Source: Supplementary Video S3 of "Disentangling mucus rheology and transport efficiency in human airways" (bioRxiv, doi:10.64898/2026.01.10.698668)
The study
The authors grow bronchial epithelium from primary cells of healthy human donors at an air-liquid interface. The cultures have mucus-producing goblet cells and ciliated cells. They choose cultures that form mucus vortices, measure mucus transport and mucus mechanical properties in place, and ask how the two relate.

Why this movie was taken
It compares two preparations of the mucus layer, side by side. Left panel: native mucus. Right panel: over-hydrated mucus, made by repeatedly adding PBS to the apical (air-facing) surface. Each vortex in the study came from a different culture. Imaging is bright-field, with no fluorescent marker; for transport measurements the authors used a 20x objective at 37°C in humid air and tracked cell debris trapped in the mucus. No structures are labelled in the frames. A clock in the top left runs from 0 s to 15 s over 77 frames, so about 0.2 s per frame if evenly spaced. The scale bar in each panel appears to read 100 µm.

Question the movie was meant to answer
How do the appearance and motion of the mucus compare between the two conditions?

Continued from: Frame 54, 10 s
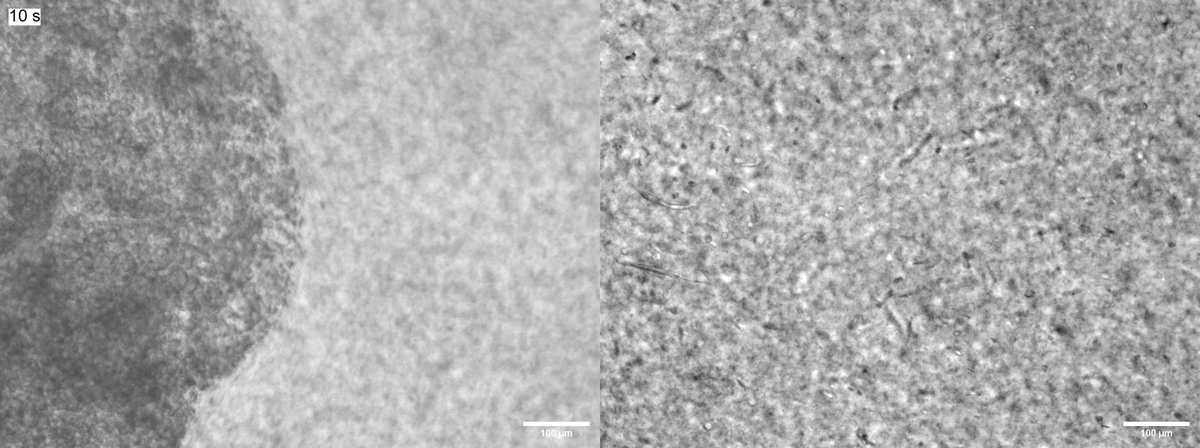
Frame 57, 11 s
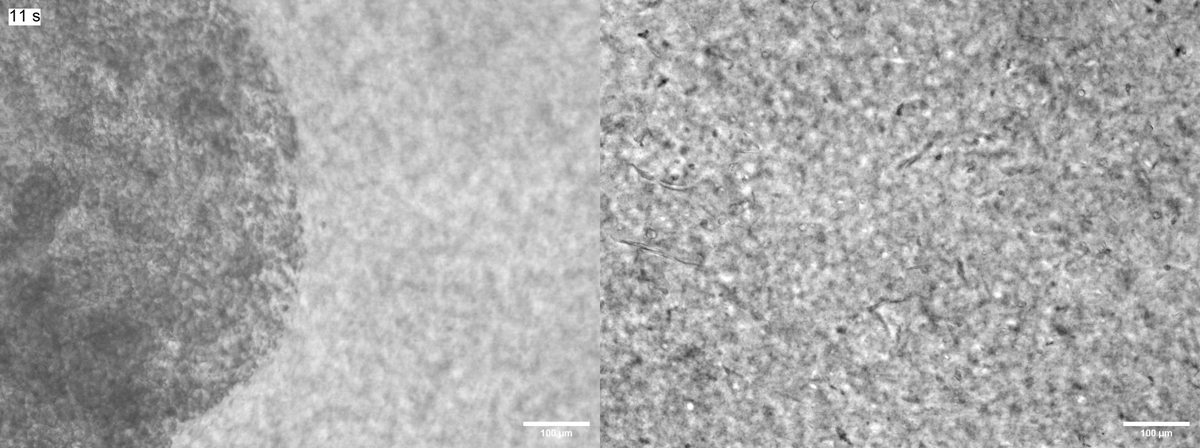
Both vortices keep turning clockwise at their established rates, and the over-hydrated layer's coordination can now be followed farther from its centre. Two clumps of debris near opposite corners, perhaps 450–500 µm out, move about 35–45 µm each along their orbits. The two strands, on one flank and nearer the centre, rise about 30 µm. All give roughly 5°, so the average turning rate is nearly the same over most of the field. Broad ciliary alignment with force growing outward could produce this in a liquid, and the debris behaves like one: the dark clump moves another 10 µm toward the centre. The straighter strand looks doubled, more likely from focus than fraying, since it keeps its length.

In the native plug, a speck on the rim travels about 65 µm, a pale patch farther in about 45 µm and an inner patch about 20 µm, in fairly even steps, or roughly 7°. The ragged projection is leaving the field without any visible break, and a smoother stretch of margin follows it. A loose fragment about 35 µm outside covers only about 30 µm, so the film there lags behind the gel.

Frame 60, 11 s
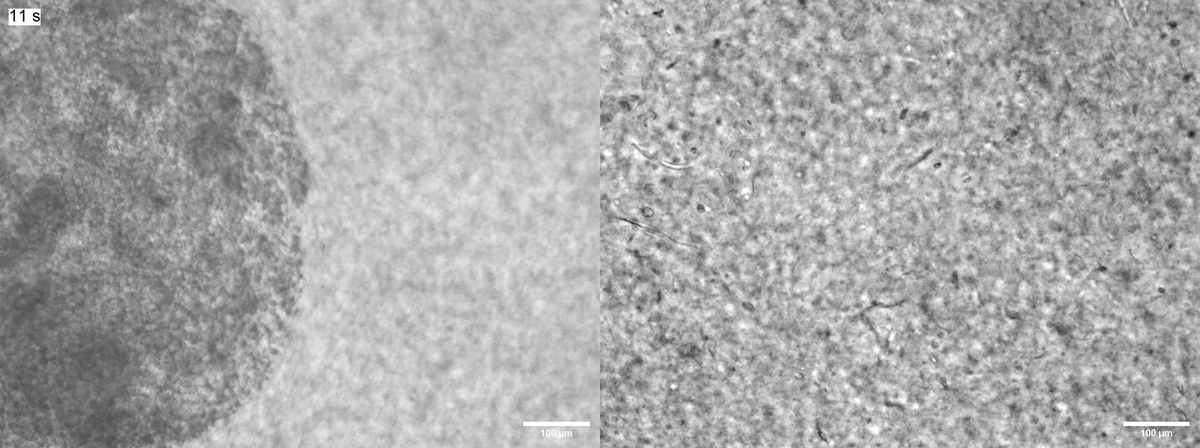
Both vortices keep turning clockwise at their established rates, with no sign that ciliary drive or native mucus cohesion has changed. In the native plug, a dark patch on the rim is carried about 75 µm, a pale patch near the lower margin about 45 µm and a dense spot about halfway in about 35 µm, or roughly 7° in 0.6 s. The lower margin now reaches some 30–40 µm farther out, but the texture inside turns with its spacing unchanged. A fuller part of the outline has therefore rotated into place, and the gel is not spreading. The fragment outside travels at just under 60 µm/s, about half the speed of solid rotation, and faster than when it lay farther from the edge. Drag from the plug on the surrounding film would produce such a gradient.

In the over-hydrated layer, the two strands rise about 30 µm and the straighter one tilts by about 5°, while debris along the lower edge moves about 30 µm across, again roughly 5°. The straighter strand now looks mostly single, which favours focus over fraying as the cause of its doubling. The dark clump creeps about 10 µm farther in, so the debris pattern is still not held fixed.

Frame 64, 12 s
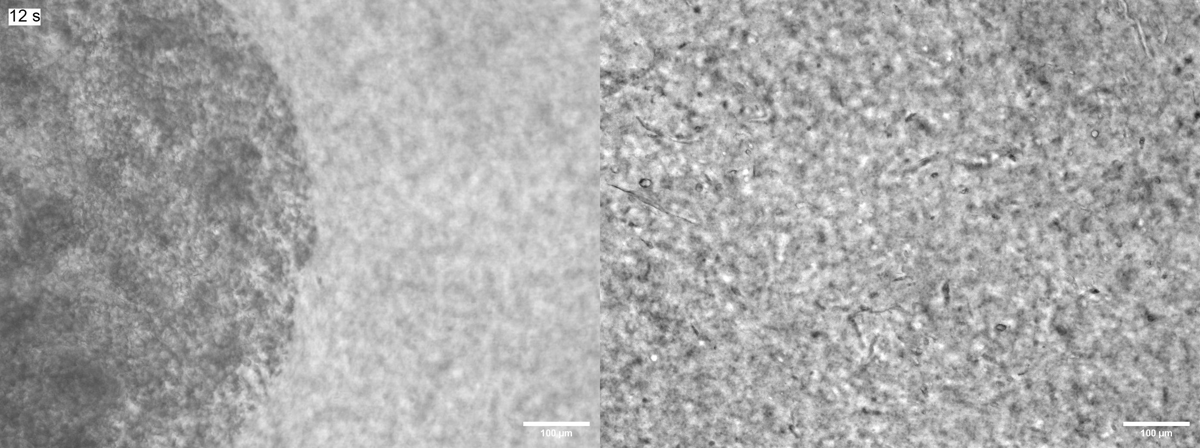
Both vortices keep turning clockwise at steady rates, and one strand shows how regular the outer part of the over-hydrated layer is. The straighter strand lies almost radially, roughly 290–420 µm from the estimated centre. Its inner end travels about 35 µm and its outer end about 50 µm, in proportion to their distances, while it stays straight and tilts by about 5°. This fits a uniform turning rate there, although a stiff strand could also resist a gentle shear. Debris on the opposite flank descends about 35 µm, giving 6–7° in all. Other strands carried in near one corner lie more along the flow. Nearer the centre, the branched strand moves outward and the dark clump inward, by some 5–10 µm each, so residual mucin does not lock the layer together.

In the native plug, the dark rim patch moves about 100–110 µm, a patch farther in about 70 µm and an inner spot about 60 µm. That is about 10° over 0.8 s, with the last step slightly longer than the rest. The over-hydrated vortex turns at nearly two-thirds of this rate. A notch just behind the rim patch persists without visible tearing.

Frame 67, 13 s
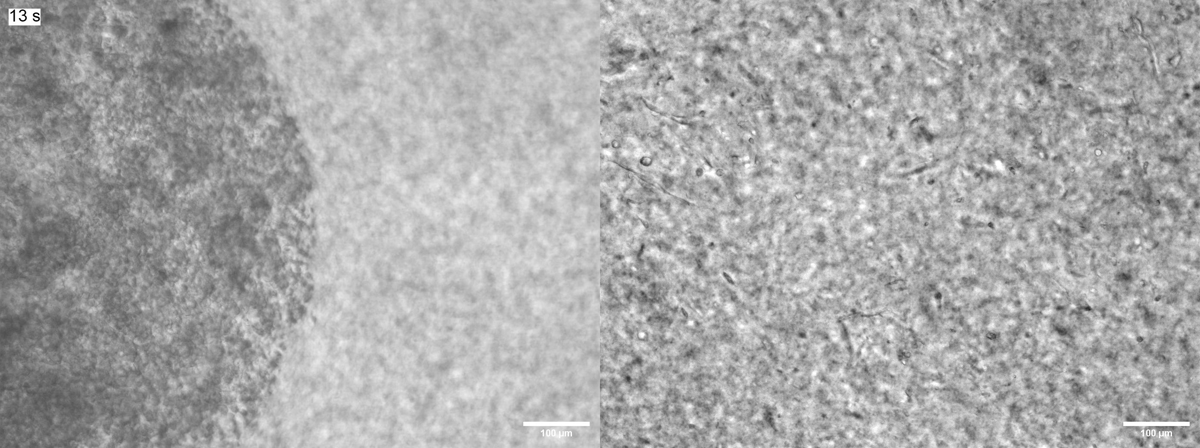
Both vortices keep turning clockwise, and nothing suggests that ciliary drive or native mucus cohesion has changed. In the native plug, the dark rim patch moves about 90 µm, a dense patch behind it about 75 µm and a small spot farther in about 50–55 µm. All three give roughly 9°, so the gel still turns with little internal shear, and the margin around the rim patch passes without visible tearing.

The plug's movement is larger midway through the interval, by more than half a normal step, about an unchanged centre and without distorting its texture. The over-hydrated layer shows no such jump, so the two panels do not share it. A ciliary surge lasting a fifth of a second across the whole plug is unlikely, and uneven frame capture in the native recording is the likelier cause.

In the over-hydrated layer, the strands rise about 30 µm and those near the opposite corner descend about 30–35 µm, or roughly 5° in its usual even steps. The ratio of about one-half in this interval therefore comes from the native jump; from the ordinary steps it remains two-thirds. The branched strand drifts about 6 µm farther from the centre, so this layer is still rearranging slowly.

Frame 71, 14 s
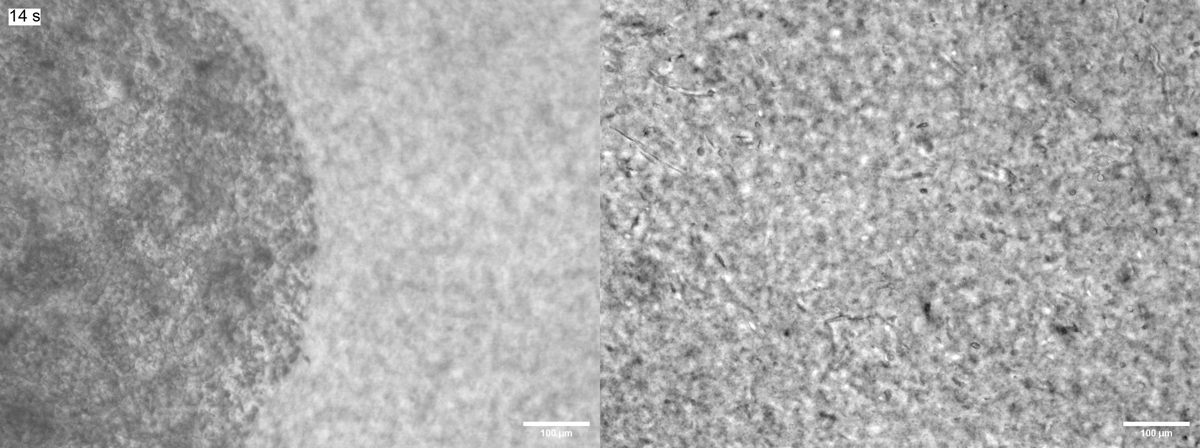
Both vortices keep turning clockwise under steady ciliary drive, and two patches inside the native plug now offer a direct check for strain. The dark patch just behind the rim is carried about 80 µm, while a spot roughly 150 µm nearer the centre moves about 50 µm, both giving 9–10° over 0.8 s. The distance between them stays near 180–185 µm to within a few percent, and the line joining them swings by about 10°. The gel therefore turns without measurable stretching. Its steps are even again, which is consistent with the earlier surge being a timing effect.

In the over-hydrated layer, the strands on one flank rise about 40 µm while those near the opposite corner descend about 45–50 µm, or roughly 6°. The native vortex thus remains the faster, with the other at two-thirds of its rate. Distances between debris 100–300 µm apart typically change by about 1.6% here, against 0.3% in the native gel, so the diluted layer is also the one that deforms. Added PBS may weaken how cilia grip the mucus, but different ciliary activity between cultures still fits the speed equally well.

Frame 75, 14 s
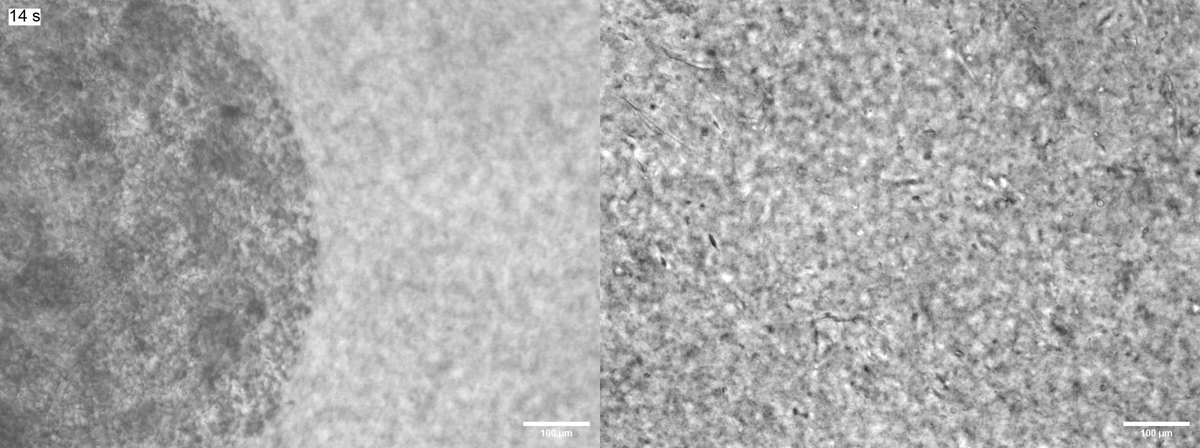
Both vortices keep turning clockwise under steady ciliary drive, and three landmarks inside the native plug now give its rotation without assuming a centre. The dark patch behind the rim and a second dark patch roughly 290 µm from it are each carried about 80 µm in fairly even steps, while a pale patch nearer the centre moves about 60 µm. Their separations stay within about 2%, and the lines joining them swing by roughly 9°. The motions share a single centre about 90–100 µm outside the field, so the mucin gel shows no detectable strain across much of the plug, as one elastic body would.

In the over-hydrated layer, strands on opposite flanks each move about 40 µm in opposite directions, or roughly 6°. That is again two-thirds of the native rate, and hydration remains inseparable from differences between cultures. The branched strand is carried about 9 µm farther from the centre while the dark clump moves about 6 µm closer to it, so here the debris does not share one rigid rotation.

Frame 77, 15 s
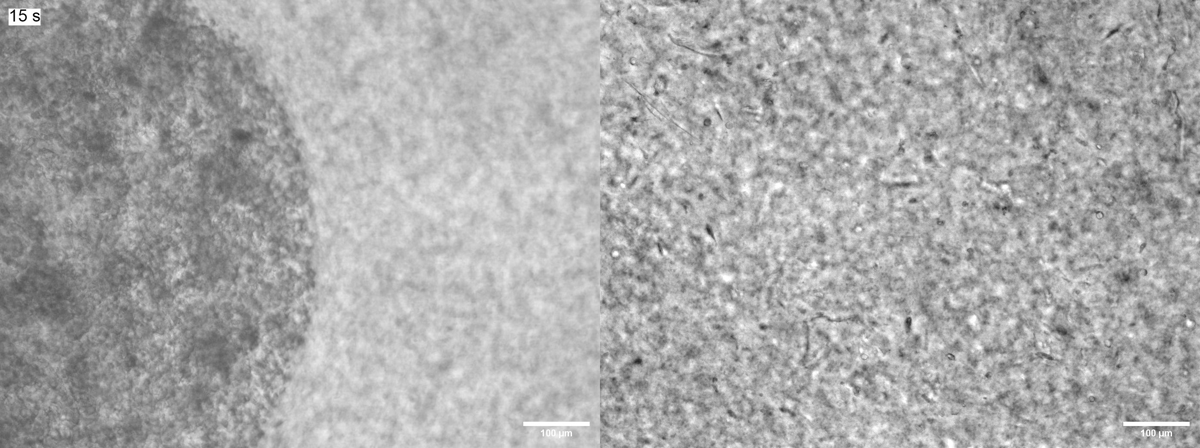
Both vortices are still turning clockwise as the movie ends, and their smaller movement reflects a shorter interval, about 0.4 s. In the native plug, two dark patches roughly 290 µm apart are each carried about 40 µm, and a pale patch nearer the centre about 28 µm. The separation of the dark patches holds to about 1% while the line joining them swings by about 5°, so the mucin gel still turns without measurable strain.

In the over-hydrated layer, strands on opposite flanks move about 20–25 µm in opposite directions, or roughly 3°, again about two-thirds of the native rate. Compared with their starting rates, both vortices have slowed by only about 2–4%, so the drive was essentially steady.

Over 15 s, the native mucus thus moves as a dense, bounded plug whose contents keep their places. The over-hydrated mucus moves as a dispersed layer, slower and still coordinated, but flowing internally: its dark clump has gone from about 330 to 100 µm from the centre, while the branched strand has gone from about 130 to 220 µm. Dilution may have loosened the mucin network and weakened ciliary grip, but one culture per condition cannot exclude different ciliary activity, and neither panel measures stiffness.

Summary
Ciliated cells beat in the thin liquid under the mucus and push it along; in similar cultures, mucus circles over cilia that beat in a circular pattern [PMC5799192]. Goblet-cell mucins make the layer a gel, so a push at one place can be shared across it.

Both cultures turned clockwise from 0 to 15 s, slowing by no more than about 2–4%. The native mucus was a dense, sharply bounded plug, turning about 12° per second with its rim moving at roughly 95–120 µm/s, depending on its uneven radius. Its ragged, indented margin passed between about 5 and 11 s and a smoother one followed, without visible tearing. Internal distances changed by only about 1% over 5 s, close to the limit of measurement, so the gel showed no clear strain.

The over-hydrated mucus was a dispersed layer with no visible border. It turned about 8° per second, two-thirds of the native rate. It was not rigid: over 5 s, debris 100–300 µm apart typically changed separation by about 7%, and over 15 s by about 20%. A dark clump spiralled inward from about 330 to 100 µm from the centre while a branched strand moved outward from about 130 to 220 µm.

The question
Appearance differs clearly: at 0, 9 and 15 s the native mucus is a dense mass with a sharp edge, while the over-hydrated mucus is a thin-looking layer with scattered debris and strands. Motion is alike in its steady rotation but differs in two ways. The over-hydrated vortex is slower, and it flows internally where the native plug turns as a solid body. A few jumps in speed, at about 5 s in the over-hydrated panel and at about 7 and 13 s in the native one, are probably uneven frame timing.

The cause of these differences is unresolved. There is one culture per condition, the fields cover different parts of each vortex, and neither stiffness nor ciliary beating is measured.

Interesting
First, the diluted layer keeps a nearly uniform average turning rate beyond about 120 µm from its centre, yet its debris rearranges. Ciliary force that rises with distance from the centre, as measured in similar swirls [PMC5799192], could set this average in a liquid, while too few mucin links remain to hold positions. I am confident of the deformation, less so of its cause; debris at different heights may contribute. Mapping ciliary beating against radius, and breaking mucin disulphide bonds in native mucus with a reducing agent, would test this: native mucus should then start to deform while its mean rotation persists.

Second, liquid outside the native plug moves, but more slowly. Small fragments about 25–50 µm beyond the rim followed it at roughly 35–60 µm/s, a third to a half of solid-body speed, at 0–3 s and 8–13 s. They tended to go faster nearer the edge. The plug may drag a thin film, or cilia may push it. Beads placed outside the rim, with optical sections across the edge, would distinguish these and show whether mucus really ends there.

Third, thin strands roughly 100 µm or longer appear in the over-hydrated layer and largely keep their shape. They could be mucin threads, which surface goblet cells form in pig airways [PMC8620232], or foreign fibres. Confidence in their identity is low. MUC5AC and MUC5B staining, with imaging of the same culture before and after PBS, would distinguish these.

